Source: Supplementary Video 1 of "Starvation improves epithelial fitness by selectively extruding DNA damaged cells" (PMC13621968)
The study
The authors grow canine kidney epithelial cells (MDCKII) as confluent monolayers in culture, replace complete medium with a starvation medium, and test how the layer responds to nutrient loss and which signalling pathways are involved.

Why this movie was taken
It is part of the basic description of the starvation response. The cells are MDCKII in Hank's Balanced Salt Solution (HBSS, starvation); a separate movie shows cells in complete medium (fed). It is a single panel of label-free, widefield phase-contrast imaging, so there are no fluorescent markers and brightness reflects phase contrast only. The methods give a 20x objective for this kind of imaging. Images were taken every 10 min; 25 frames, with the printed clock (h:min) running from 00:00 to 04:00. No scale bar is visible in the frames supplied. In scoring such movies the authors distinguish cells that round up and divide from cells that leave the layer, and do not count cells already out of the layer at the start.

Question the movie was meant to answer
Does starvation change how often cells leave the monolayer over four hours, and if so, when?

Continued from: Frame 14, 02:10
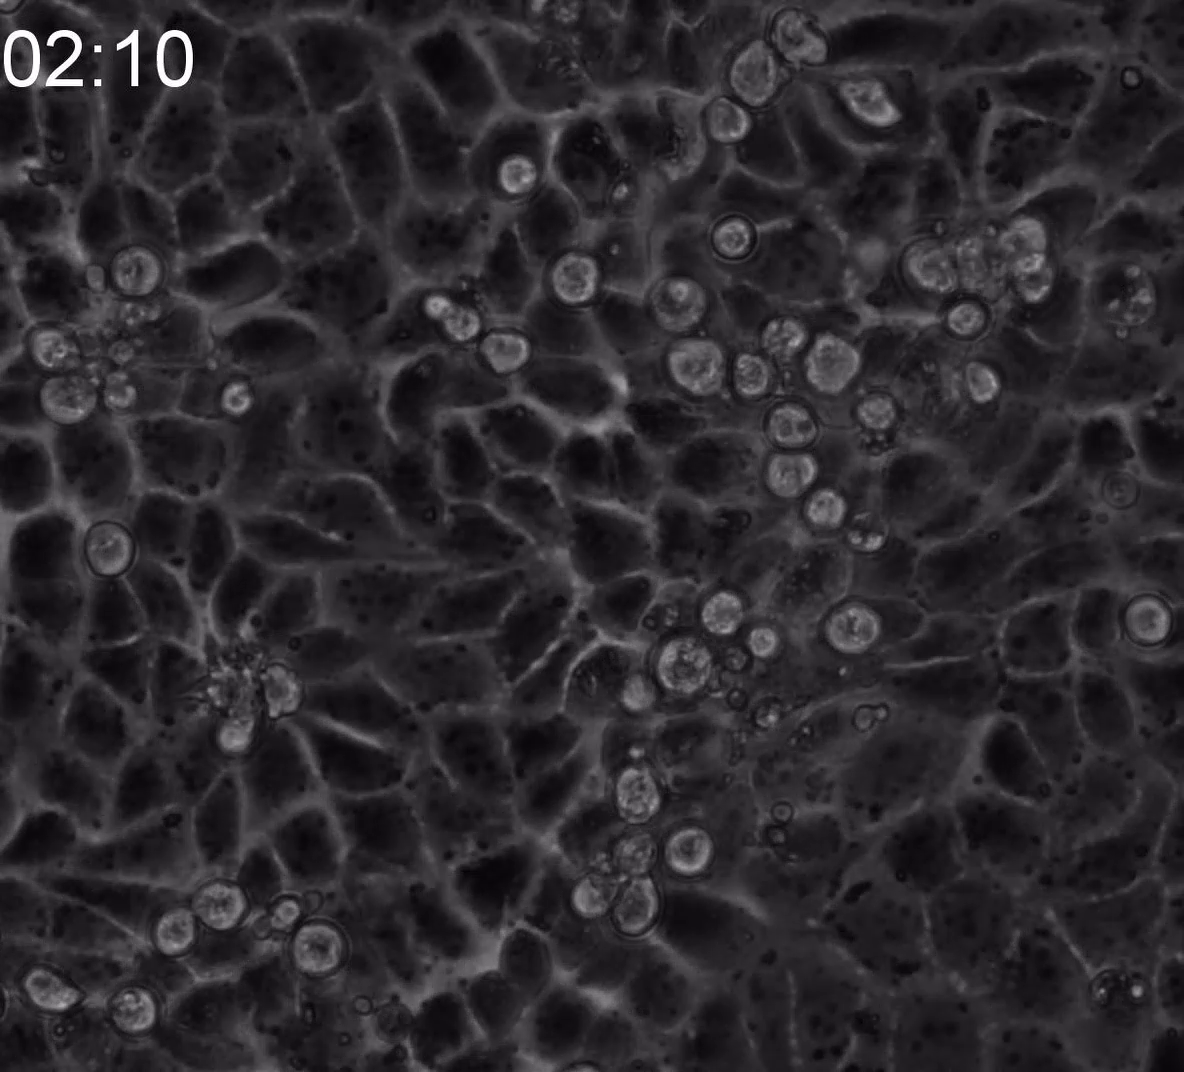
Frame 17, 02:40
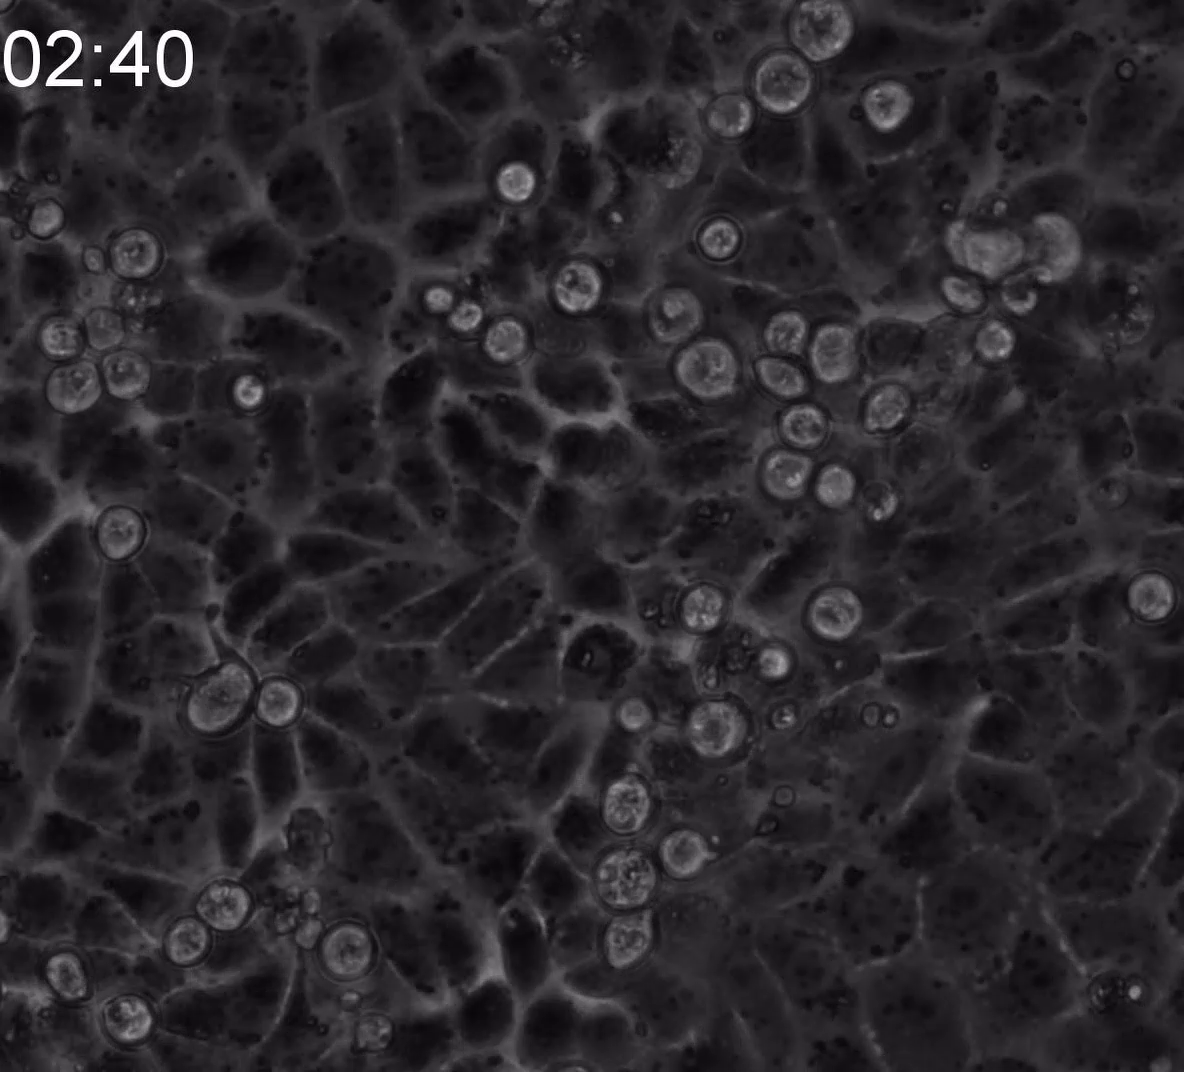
The layer's activity has shifted toward finishing exits already under way, with fewer clear new ones, and the commonest change is that blebbed bodies become whole, rounded cells. Right of centre, the small sphere enlarges to a full-sized oval by 02:40 as the lobes beside it disappear, so most of those lobes were probably blebs. In the left of the sheet, the lobes around the spiky remnant gather into a large oval body, still tethered by a tail, beside a smaller smooth sphere. Two cells probably left together; their unequal sizes and the violent blebbing argue against division. The lower-centre lobes likewise merge into larger bodies, and at upper left two more rounded bodies take shape beside a few small spheres that persist.

The spindle-shaped cell near the top holds its form to 02:20, becomes lobed by 02:30 and is a compact, nearly round body at 02:40, which supports extrusion over drift. Retraction of blebs by a recovering actomyosin cortex would explain this shared course, but nothing here reports myosin.

At the left margin a new lobed body appears by 02:20 and rounds up, a possible exit. At lower left, a lobed body is now a cluster of small vesicles, either fragmenting or blebbing heavily, and a sheet cell beside it has turned dark and ragged. The sheet still shows no gap.

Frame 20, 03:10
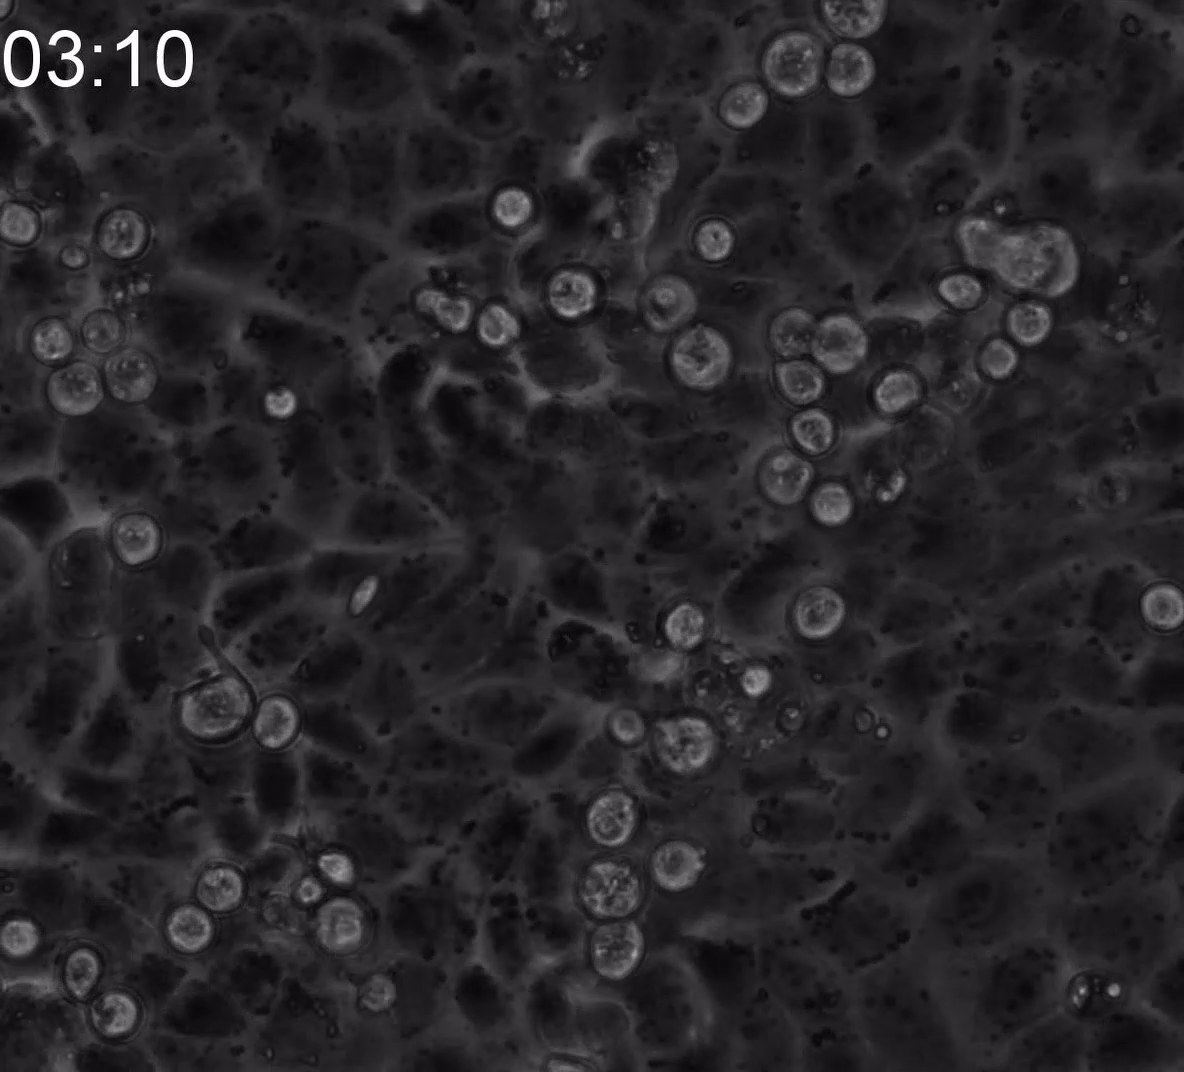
The layer is now losing few new cells, and most activity is among cells already out. The clearest exit is at lower left: the dark, ragged-edged cell of 02:40 rises as a pale, lobed body by 02:50 and is a compact bright body by 03:10. Beside it, the older vesicle cluster has condensed to a small sphere and a faint, vesicle-filled body, so whether that cell is fragmenting or still blebbing is unclear. A small spindle-shaped body in the left of the sheet appears in one step by 03:00 and has swung round by 03:10, so it is loosely held or free and may have drifted in.

Right of centre, two large, pale, thin-walled bulges stand out at 02:50 to 03:00 and have faded by 03:10 without becoming refractile. They may be transient swellings or leaky blebs rather than exits. Near the top, another low-contrast body bulges up beneath a long-standing granular one. The large oval body keeps its tail, showing that separation can lag well behind rounding.

Borders fade across much of the sheet, by about 30 per cent in the intact regions since 02:40, perhaps as tension eases and cells flatten into vacated area. Fine granules inside those cells lose much less contrast, which argues against focus drift alone. No gap is visible.

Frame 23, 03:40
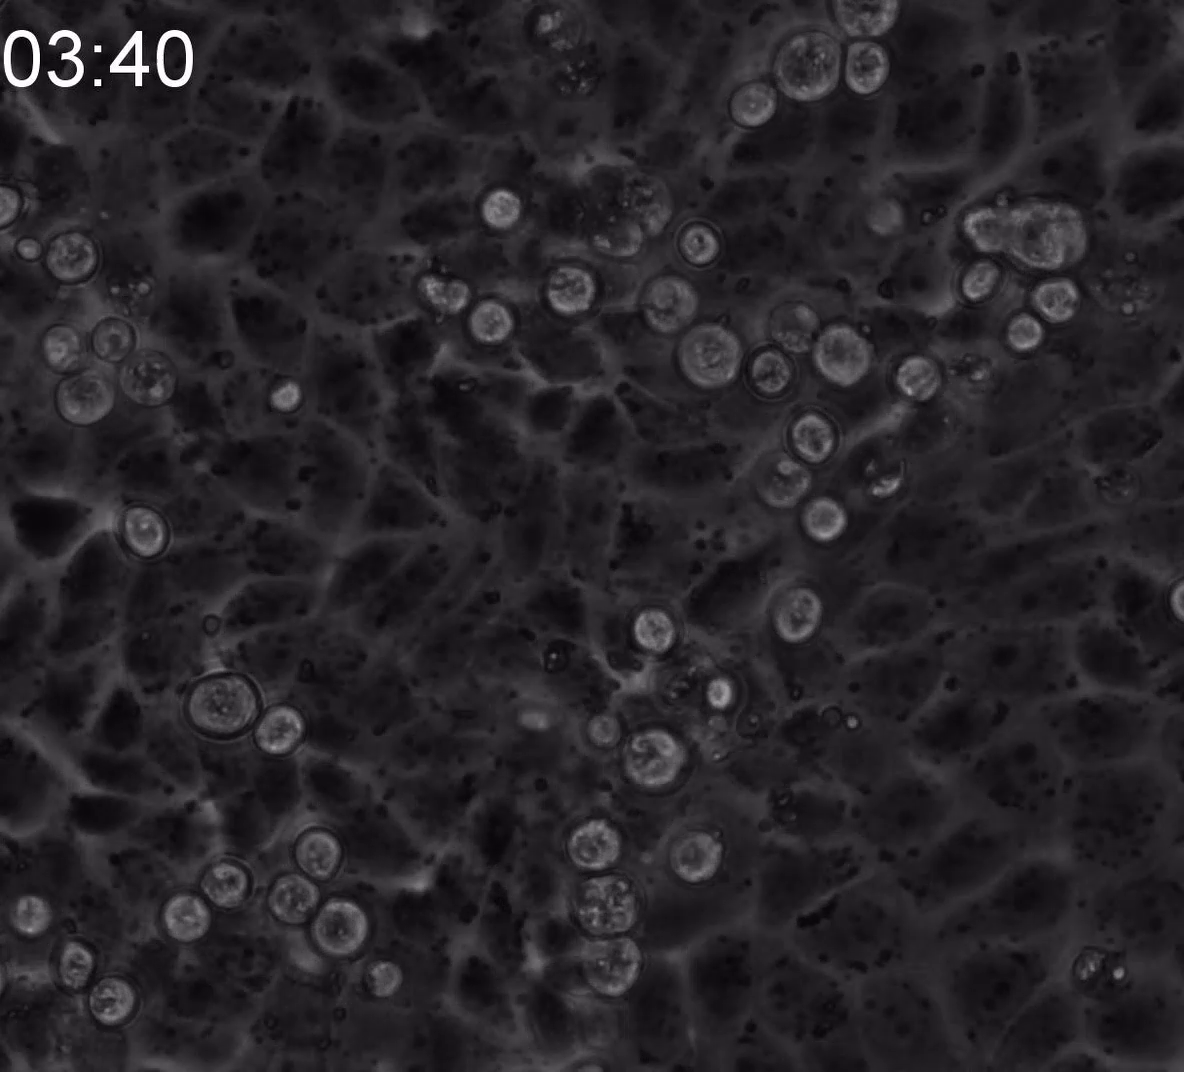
The layer now shows no new exit that can be traced from a flat cell, and most change is among cells already leaving or out. The two lower-left bodies have become smooth, rounded cells by 03:30, including the one that had been a cluster of vesicles, so most of its lobes were probably blebs retracted as cortical contraction eased. The large oval body in the left of the sheet releases slowly: by 03:20 its tail has thinned to a thread and left a ring-like vesicle at its far end, and by 03:40 the thread is gone and the body is rounder. Its last adhesion has therefore probably parted, about an hour after the cell had rounded.

The spindle-shaped body turns, blurs and apparently drifts well away by 03:40, confirming that it is loose. A blurred sphere appearing suddenly at upper right by 03:20 is likewise probably floating, not a local exit. Near the top, the granular body and the one that bulged up beneath it broaden together without becoming round or refractile, perhaps dying cells.

Borders across the closed sheet regain only a little contrast and remain about a third weaker than at 01:20. The fading is therefore lasting, which fits a layer that has relaxed or flattened after the exits, although phase contrast does not measure tension.

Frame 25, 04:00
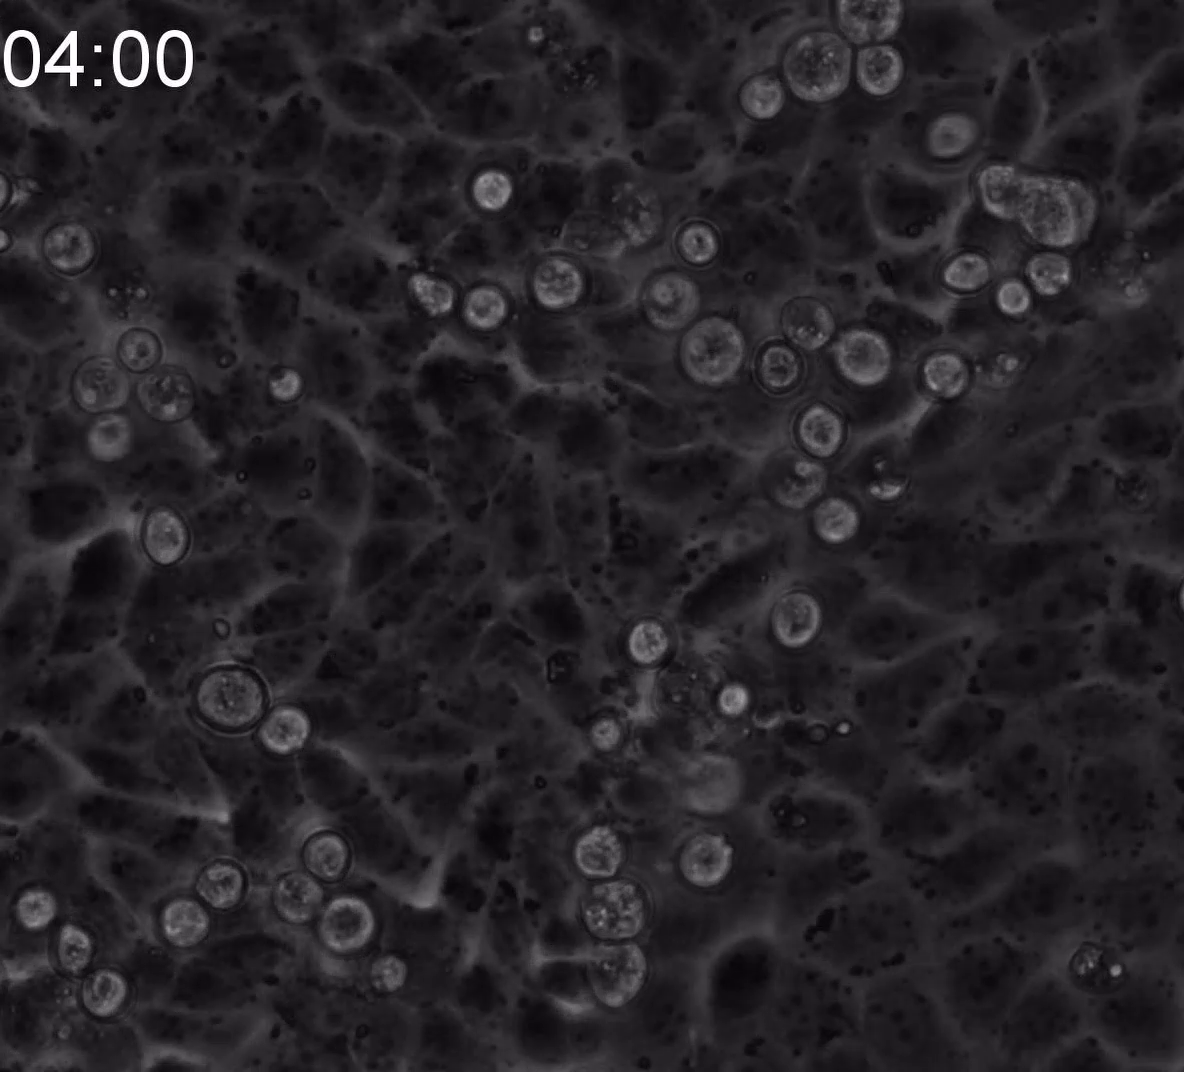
The layer ends the four hours with no new traceable exit; the changes are mainly among cells already out. The large round cell at lower centre shifts and blurs by 03:50, probably lifting free of its last contacts. The loose spindle-shaped body tumbles, then vanishes, and the upper-left cluster rearranges, so some shed cells are only weakly held. A rounded body at upper right appears in one step by 04:00, more likely floating in than extruded there.

Of the two low-contrast bodies near the top, the lower one spreads and fades to a thin outline, consistent with a dying cell losing its contents, while its granular neighbour persists. Most other shed cells stay round and refractile, though that does not prove they are alive.

A few sheet cells have gained bowed, bright margins without rising, and no gap opens. Within this movie, traceable exits cluster between roughly 00:30 and 02:10, then dwindle. That suggests an early, transient response, perhaps as the most susceptible cells leave or the rest adapt, but attributing it to starvation requires the fed comparison.

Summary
This MDCKII sheet acts as a sealed barrier that can discard cells: junctions hold neighbours together, and in known epithelial extrusion actomyosin squeezes a cell out while its neighbours close beneath it. About 15 to 20 rounded bodies were already present at 00:00, and no convincing exit occurred by 00:20. From about 00:30, cells at scattered sites rose, narrowed or blebbed, then compacted. One cell right of centre narrowed to a spindle by 01:00 and was a compact body by 01:20, so an exit took roughly 20 to 30 minutes. Traceable exits continued to about 02:10, became sparse, and the last clear one was around 02:50. Many leaving cells broke into lobes that looked like fragments, then became single round bodies within about 20 to 50 minutes; one kept a tether until after 03:30. A few bodies faded or stayed as debris, probably dying. No gap opened, so the remaining cells probably spread to cover the losses, though that spreading was never directly seen. I saw no clear division.

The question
Together with the fed movie, this one gives a partial yes. Cells leave the starved layer in an early wave, roughly 00:30 to 02:10, then exits dwindle. Counted by eye, rounded bodies rise from about 15 to 20 at 00:00 to nearly 50 by 01:40, then only to about 55 by 04:00. The fed layer shows about ten at both the start and the end, with only a few cells rising or blebbing and no comparable wave. The frames at 01:00, 01:20, 01:40 and 02:10 show the traceable exits best. These are approximate counts of bodies, including arrivals by drift, and not an extrusion rate. There is one field per condition, and it is not stated here whether the fed cells had the same medium change, so repeat fields and matched controls are needed.

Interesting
1. Several exiting cells blebbed violently, then became smooth and refractile (left of the sheet, 01:50 to 02:40; right of centre, 01:50 to 02:40; lower left, 02:40 to 03:30). Some may leave alive, with cortical contraction that later relaxes. In other MDCKII work, crowded live cells with the least ATP are selected for extrusion (PMC12571905), so an early loss of energy-poor cells is one possible reason the wave ends. High confidence in the shape change, low in survival and energy. Test with a caspase-3 reporter, a membrane-integrity dye, an ATP sensor and replating of shed cells.

2. Exits seem to cluster at lower left, lower centre and right of centre, while much of the lower right stays intact. Local crowding, or signals from departing neighbours, could prime cells. Low to moderate confidence, since drifting bodies can gather. Test by mapping tracked exit origins against cell density, with an ERK or calcium reporter.

3. Border contrast across the layer rises to a peak around 01:20, within the exit wave, then falls by about a third by 03:10 and stays low to the end; in the fed layer it is nearly constant. Tension or cell shrinkage could rise briefly and help drive exits, after which the layer relaxes and flattens. Moderate confidence in the change, low in the cause: focus drift is not fully excluded, and borders also brighten when cells lose water. Test with focus-locked imaging, cell-volume and myosin reporters, and laser ablation of junctions.

